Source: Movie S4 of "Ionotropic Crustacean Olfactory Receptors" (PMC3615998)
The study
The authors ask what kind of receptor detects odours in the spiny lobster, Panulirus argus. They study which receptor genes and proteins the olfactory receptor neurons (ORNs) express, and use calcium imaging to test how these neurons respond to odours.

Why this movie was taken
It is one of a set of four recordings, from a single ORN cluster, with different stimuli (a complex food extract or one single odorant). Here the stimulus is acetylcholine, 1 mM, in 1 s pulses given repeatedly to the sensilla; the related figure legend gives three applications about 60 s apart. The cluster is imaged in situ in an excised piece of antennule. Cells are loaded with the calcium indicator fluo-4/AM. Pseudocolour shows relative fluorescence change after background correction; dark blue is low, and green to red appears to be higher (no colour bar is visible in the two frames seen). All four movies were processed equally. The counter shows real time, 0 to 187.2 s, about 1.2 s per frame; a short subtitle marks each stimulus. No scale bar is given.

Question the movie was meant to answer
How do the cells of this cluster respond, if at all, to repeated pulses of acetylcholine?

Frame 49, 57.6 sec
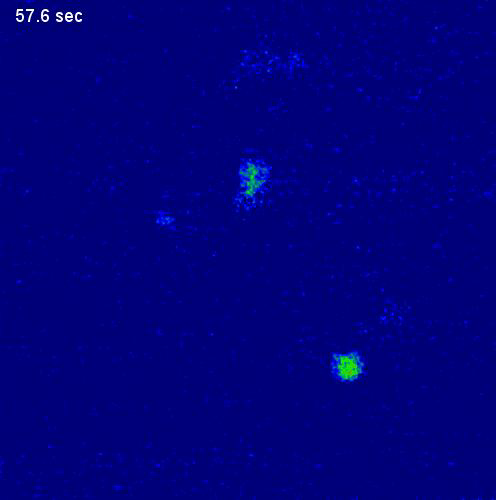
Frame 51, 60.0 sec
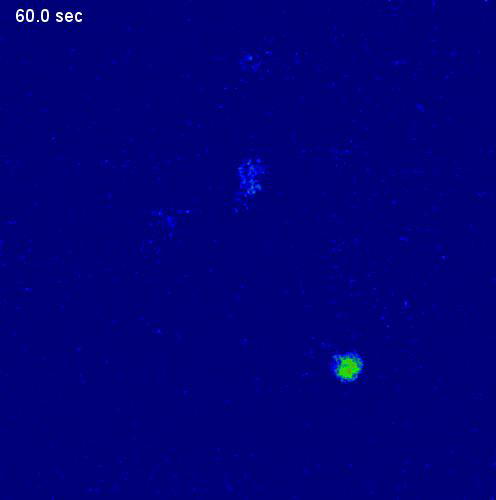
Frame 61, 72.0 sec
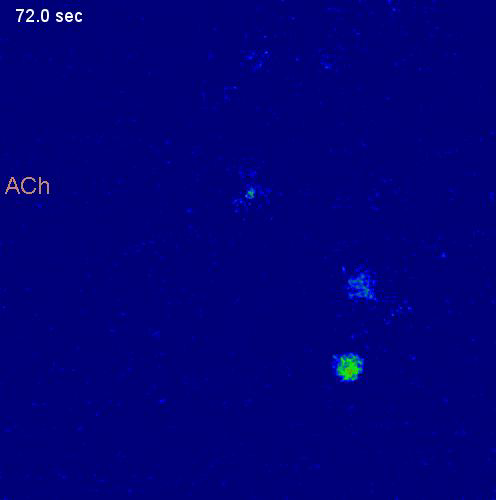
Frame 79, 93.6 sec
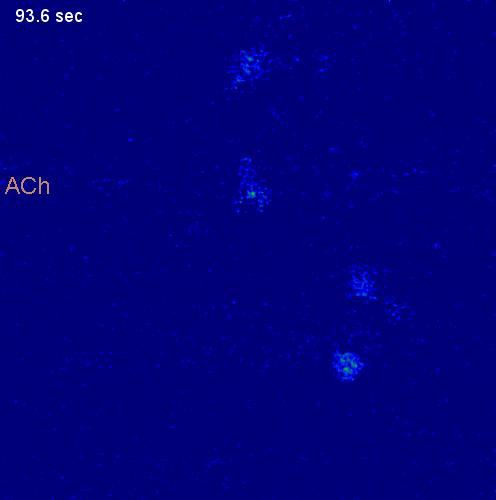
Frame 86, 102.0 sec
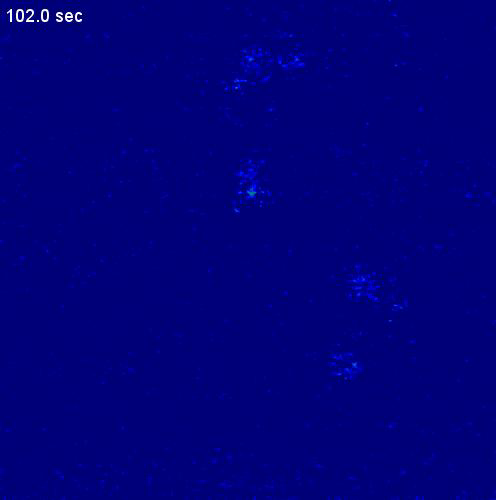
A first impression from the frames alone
A silent neuron switches on without a new pulse, oscillates at 11 to 12 s, then drifts toward steady high calcium. Seen: this soma is mostly dark until 48.0 s, fills strongly by 54 to 57.6 s, then shows deep lows at 68.4, 79.2, 90.0, 102.0 and 112.8 s. Later lows at 124.8, 136.8, 148.8 and 160.8 s become mostly shallower, and the cell ends with the strongest signal of the movie. Established: some lobster ORNs burst rhythmically, with calcium oscillations. Inference: this single record may capture a change from discrete bursting to nearly tonic firing, a state change the background does not mention. Failing calcium control in excised tissue is a rival cause.

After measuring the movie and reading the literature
Quiet smell neuron starts pulsing, then stays high
One of 12 active spots in a lobster smell-cell cluster was nearly dark for 43 seconds, lit up without a new odour pulse, waxed and waned about every 11-12 seconds and then settled at a high calcium signal; other spots also crept up late, so this may be ordinary spontaneous activity or slowly failing calcium control.

The tests that would settle the cause, spike recording and a viability dye, cannot be run on this movie; what follows is about calcium signal only.

Movie S4 asks which olfactory receptor neurons answer acetylcholine. One soma does so at 12, 72 and 132 s and returns to baseline each time. The soma below it behaves differently, and the first reader described it largely correctly. After inverting the pseudocolour, it is near zero until 43 s apart from a one-frame event at 21.6 s, so 'silent' is slightly too strong. It rises from 44.4 s, far from any pulse, peaks at 58.8 s, waxes and wanes down to 0.31 at 102 s, then climbs to 2.2 while its fluctuation shrinks from SD 0.206 to 0.062. It is a fixed round disc, independent of neighbours and background, and does not step at any of the three response times.

The 11-12 s rhythm is moderately supported. The autocorrelation peaks at 12 s (p = 0.00025, window chosen after looking), but spectral tests give 0.03-0.08 in selected windows and about 0.2 over the full span, a 4.3 s component is also present, and some lows were left off the reader's list. Sampling every 1.2 s may alias faster bursts.

The full sequence is 1 of 12 active positions in S4. S2 has a looser parallel (1 of 20): brief early events, switch-on near 89 s, slow waves, plateau. One S3 soma ramps from about 94 s without clear waves. Against a cell-specific switch, 6 of 12 S4 positions end high, some faint and perhaps due to movement; this favours a shared slow cause such as failing calcium control.

The same laboratory had shown that some of these neurons burst spontaneously, with calcium oscillations at 0.015-0.9 Hz, including an example at 0.09 Hz, and spikes accompanying the waves (PMC3325939). The rhythm is thus ordinary here. What I did not find there is one cell going from quiet to waves to plateau; each cell's pattern is called consistent. The source paper neither discusses nor recognisably plots it, and its traces are drift-compensated and scaled per cell.

Best explanation: a spontaneously bursting neuron accumulating calcium (about 0.5); calcium dysregulation next (about 0.35). 'Near-tonic firing' is untested, since indicator or display compression would look the same. Two close papers could not be opened. I score it as a new instance of known spontaneous activity with an unproven state change.

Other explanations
1. Failing calcium control or photodamage in excised, enzyme-treated, illuminated tissue (about 0.35). For: 6 of 12 active S4 positions end high from a low start, against 1 of 16 in S3 and 0 of 20 in S2 by the same rule (the S2 plateau soma just misses the low-start cut-off, 0.23 against 0.20). Against: the ACh cell returns to baseline after all 3 pulses; this soma fell to 0.3-0.6 after switching on; its half-time (53 s) differs from the other S4 risers (94 and 140 s). Not excluded; no viability marker.
2. Delayed or network effect of ACh (about 0.07). For: onset about 32 s after the first response. Against: no step at any of the 3 response times; similar late switch-on under arginine and aspartate; few if any correlated changes in 1298 ORN pairs (PMC3325939).
3. Movement, focus or background correction (about 0.05 for this soma). Against: fixed round soma, flat background. More plausible for the faint, irregular ramps at (199,266) and (72,246), so those may not count as switch-ons.
4. Display or indicator compression, explaining only the shrinking waves at the end (about 0.4 for that part, not exclusive): fluo-4 saturates (established) and the colour scale is uncalibrated. Untested.

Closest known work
Nearest opened: PMC3325939. Same group, species and preparation; spontaneous calcium oscillations 0.015-0.9 Hz in bursting ORNs, steady calcium in tonic ones, joint spike recording. Left as new: a change within one soma from near-dark to waves to plateau, not found in the parts read, where pattern is called consistent per cell and slow changes were subtracted as mainly bleaching.
PMC4711578 (opened, passages): bursting ORNs with distinct intrinsic frequencies; no state change in the passages read.
PMC12991211 (opened, passages): juvenile lobster ORNs, tonic and oscillating calcium without stimulus; no transition in the passages read.
PMC11275187 (not opened; abstract opening): mouse mitral cell firing patterns transform spontaneously; other neuron and animal.
PMC4254087 (not opened; abstract opening): rat mitral cells, bursts over 100 s, about half silent between; other neuron and animal.
PMC3050052 and PMC2856499 could not be opened and may contain it.

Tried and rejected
Drift or focus for this soma; common-mode signal; repeated frames; ACh locking. A clean 11-12 s oscillator: autocorrelation for (p = 0.00025, post hoc), whole-span spectrum against (about 0.2). A visibly flickering S3 soma used as a positive control failed the spectral test (p = 0.29) - it may be irregular or aliased; the injected-sine test then measured the power. Matching this soma across movies: a nearby S1 site answers TET promptly and nearby S2 and S3 sites flicker weakly, but identity is unproven.

